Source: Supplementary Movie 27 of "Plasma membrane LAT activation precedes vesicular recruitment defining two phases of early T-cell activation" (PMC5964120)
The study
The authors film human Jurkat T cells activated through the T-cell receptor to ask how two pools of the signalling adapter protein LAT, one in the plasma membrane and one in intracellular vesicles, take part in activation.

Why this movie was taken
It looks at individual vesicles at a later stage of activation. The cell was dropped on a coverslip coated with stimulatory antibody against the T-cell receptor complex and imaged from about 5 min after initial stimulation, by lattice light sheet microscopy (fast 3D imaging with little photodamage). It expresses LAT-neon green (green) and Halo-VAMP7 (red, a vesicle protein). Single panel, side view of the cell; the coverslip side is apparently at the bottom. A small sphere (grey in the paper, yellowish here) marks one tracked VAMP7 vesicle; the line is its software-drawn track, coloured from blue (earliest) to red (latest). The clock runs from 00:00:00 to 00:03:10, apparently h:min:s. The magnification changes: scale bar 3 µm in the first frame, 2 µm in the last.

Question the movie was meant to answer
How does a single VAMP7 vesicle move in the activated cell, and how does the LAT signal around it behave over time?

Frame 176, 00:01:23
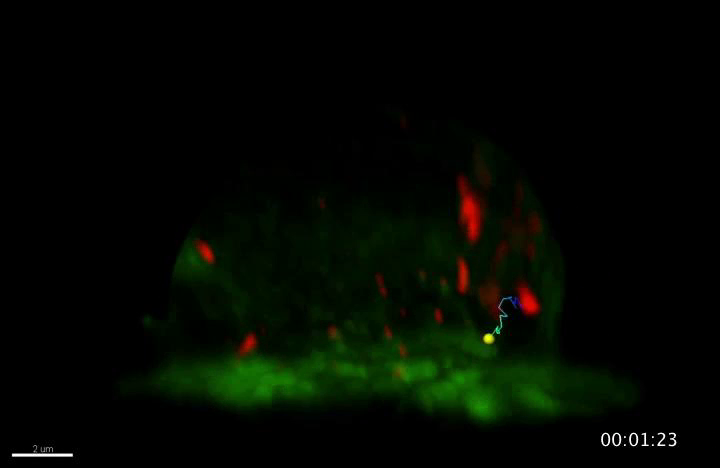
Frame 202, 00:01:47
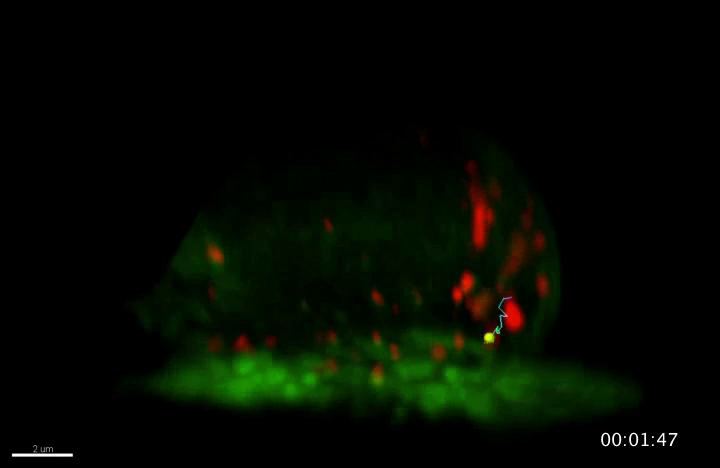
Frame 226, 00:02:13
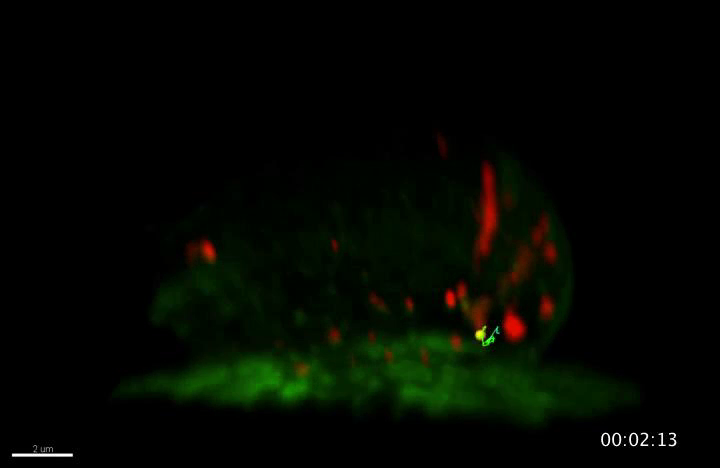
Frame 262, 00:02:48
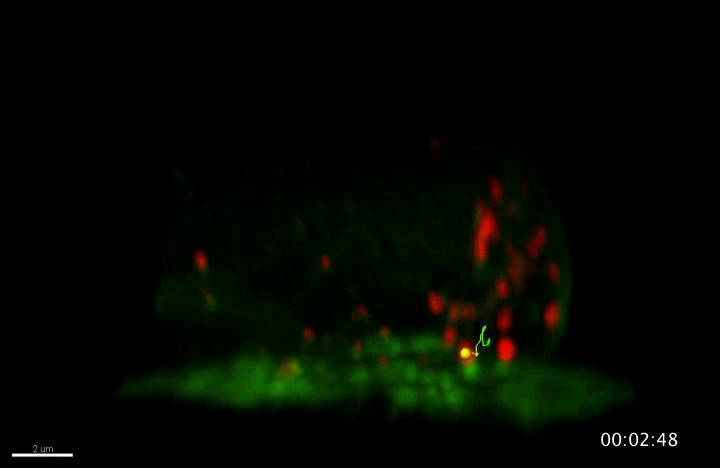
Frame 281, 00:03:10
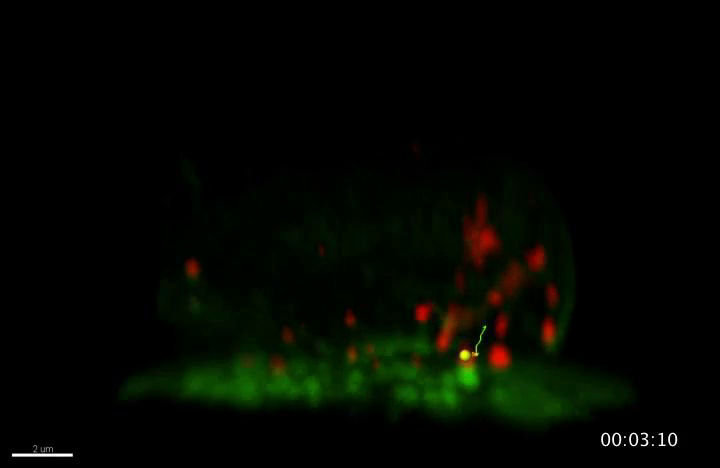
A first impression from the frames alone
A new LAT hot spot grows under a parked VAMP7 vesicle while LAT elsewhere fades. Seen: LAT is weak beneath the vesicle at about 145 s, forms a compact spot by about 152-155 s, and by 190 s is the brightest LAT in the cell. LAT over the rest of the cell dims over the same period. VAMP7 stays beside the spot and strengthens, and only the edge of the spot overlaps VAMP7. The spot also enlarges toward the contact. Inference: this is not what simple full fusion predicts, because VAMP7 should then disperse. It could be LAT clustering in membrane that the vesicle touches, a separate LAT carrier docking next to it, LAT sorted away from VAMP7 within one compartment, or a local membrane fold. Growth over tens of seconds against general fading argues against a display change.

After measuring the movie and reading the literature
LAT flare under a stopped VAMP7 vesicle
When one tracked vesicle carrying VAMP7 reached the activated face of a T cell and slowed, a bright patch of the signalling protein LAT built up just beneath it, and this is the same 'LAT flare' the authors themselves describe and show for this vesicle.

The tests that would settle mechanism (raw depth, membrane dye, fusion sensor, separate labelling of the two LAT pools) cannot be run on this rendered movie. What follows rests on one vesicle here and one in Movie 28, both chosen by the authors.

A VAMP7 vesicle in an activated Jurkat cell descends to the antibody-coated face and slows. As it arrives, LAT collects in a compact patch between it and the contact. With sphere and track masked, LAT below the vesicle relative to flanking membrane goes from 0.70-0.98 to 1.27 at 145 s, about 1.5 at 150 s and about 1.8 by the end, and the patch enlarges. Total LAT falls 19% meanwhile. The median contact window changes 0.85-fold, the patch 2.2-fold, and the fifteen largest rises of 589 lie there. The observation stands.

Three measurements go against the wording or the simplest reading. Growth is not steady: the patch dips at about 168 s before a second rise, as the authors' panels also show, and by 210 s it has gone while VAMP7 remains. VAMP7 does not simply strengthen: a ring round the sphere gives 30-53 before, a peak of 80 at 168 s, then 51-65; I claim only that VAMP7 is not lost. And VAMP7 near the contact is neither sufficient nor needed for a LAT spot: 0 of 24 other near-contact VAMP7 detections have LAT beneath above 1.5 times flanks, while LAT spots with little VAMP7 above them exist.

In Movie 28, LAT below the vesicle rises from about 0.9-1.0 to 2.6 times flanks on arrival. So the flare is found in 1 of 3 other movies opened; Movies 25 and 26 follow vesicles away from the coverslip and do not test it.

Full collapse fits poorly because VAMP7 and compact LAT persist. Clustering at a docked vesicle, partial delivery, a fold and endocytosis remain open.

The source paper reports this exact event. The legend says Movie 27 captures a LAT 'flare'; the text names the times, tip enrichment, vesicle trapping and the resolution limit. Fig. 6 shows and plots flares; Fig. 7 and Supplementary Figs 4 and 5 show related LAT rises. The Discussion already argues from absence of collapse to kiss-and-run, clustering on docked vesicles and co-clustering in trans; reviewers raised the same point. PMC7916135, opened, concerns LAT transport and had no flare in the passages read. What is left is an uncommented two-step course in one vesicle. The finding is sound but already published in its source.

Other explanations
Full collapse fusion (about 5%): VAMP7 and compact LAT persist about 40 s; against my reading, in the paper's Fig. 6b event both signals on the vesicle fall after the flare. Membrane fold or lifting (about 8%): authors see lifting in Movie 28; no membrane dye, so untested. Independent LAT cluster that the vesicle happens to sit on (about 7%): LAT spots with little VAMP7 above them exist, e.g. frame 120 (447,388) value 254 and frame 219 (288,389) value 182, and 0 of 24 other near-contact VAMP7 detections carry a comparable spot, so neither VAMP7 nor its nearness is sufficient or necessary; timing at arrival in 2 vesicles speaks against chance, but both were selected by the authors. Endocytosis at the cluster (about 5%): named by the authors, not testable here. Projection of objects at different depths: not tested by me; the paper's zoomed panels and en face views of other vesicles speak against it. Display rescaling or bleed-through: disfavoured, as surroundings dim and the brightest red vesicle beside it (R 218-227) has LAT of only 5-19 at its centre and 0.94-1.22 of flanks below it.

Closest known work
PMC5964120 (opened): same event, same vesicle, same times, same alternatives; this vesicle's two-step time course and a comparison with the whole contact are not plotted there. PMC7916135 (opened, passages only): VAMP7 regulates anterograde LAT transport to the synapse; no single-vesicle flare in the passages read. PMC6599081 (abstract only): GMAP210 and VAMP7 vesicles in LAT delivery. PMC4217495 (abstract only): neuronal receptors staying clustered at insertion sites; other cell and cargo. Left as new: at most the undiscussed dip and second rise in one vesicle.

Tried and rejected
Display change or bleaching (window comparison). Sphere brightness: peaks at row 358 in a check were sphere edge, masked in a check. VAMP7 doubling: withdrawn after the ring measurement. VAMP7 nearness as sufficient: 0 of 24 other detections. Full fusion as best fit. Movies 25 and 26 as controls: not usable. A check failed on an import.

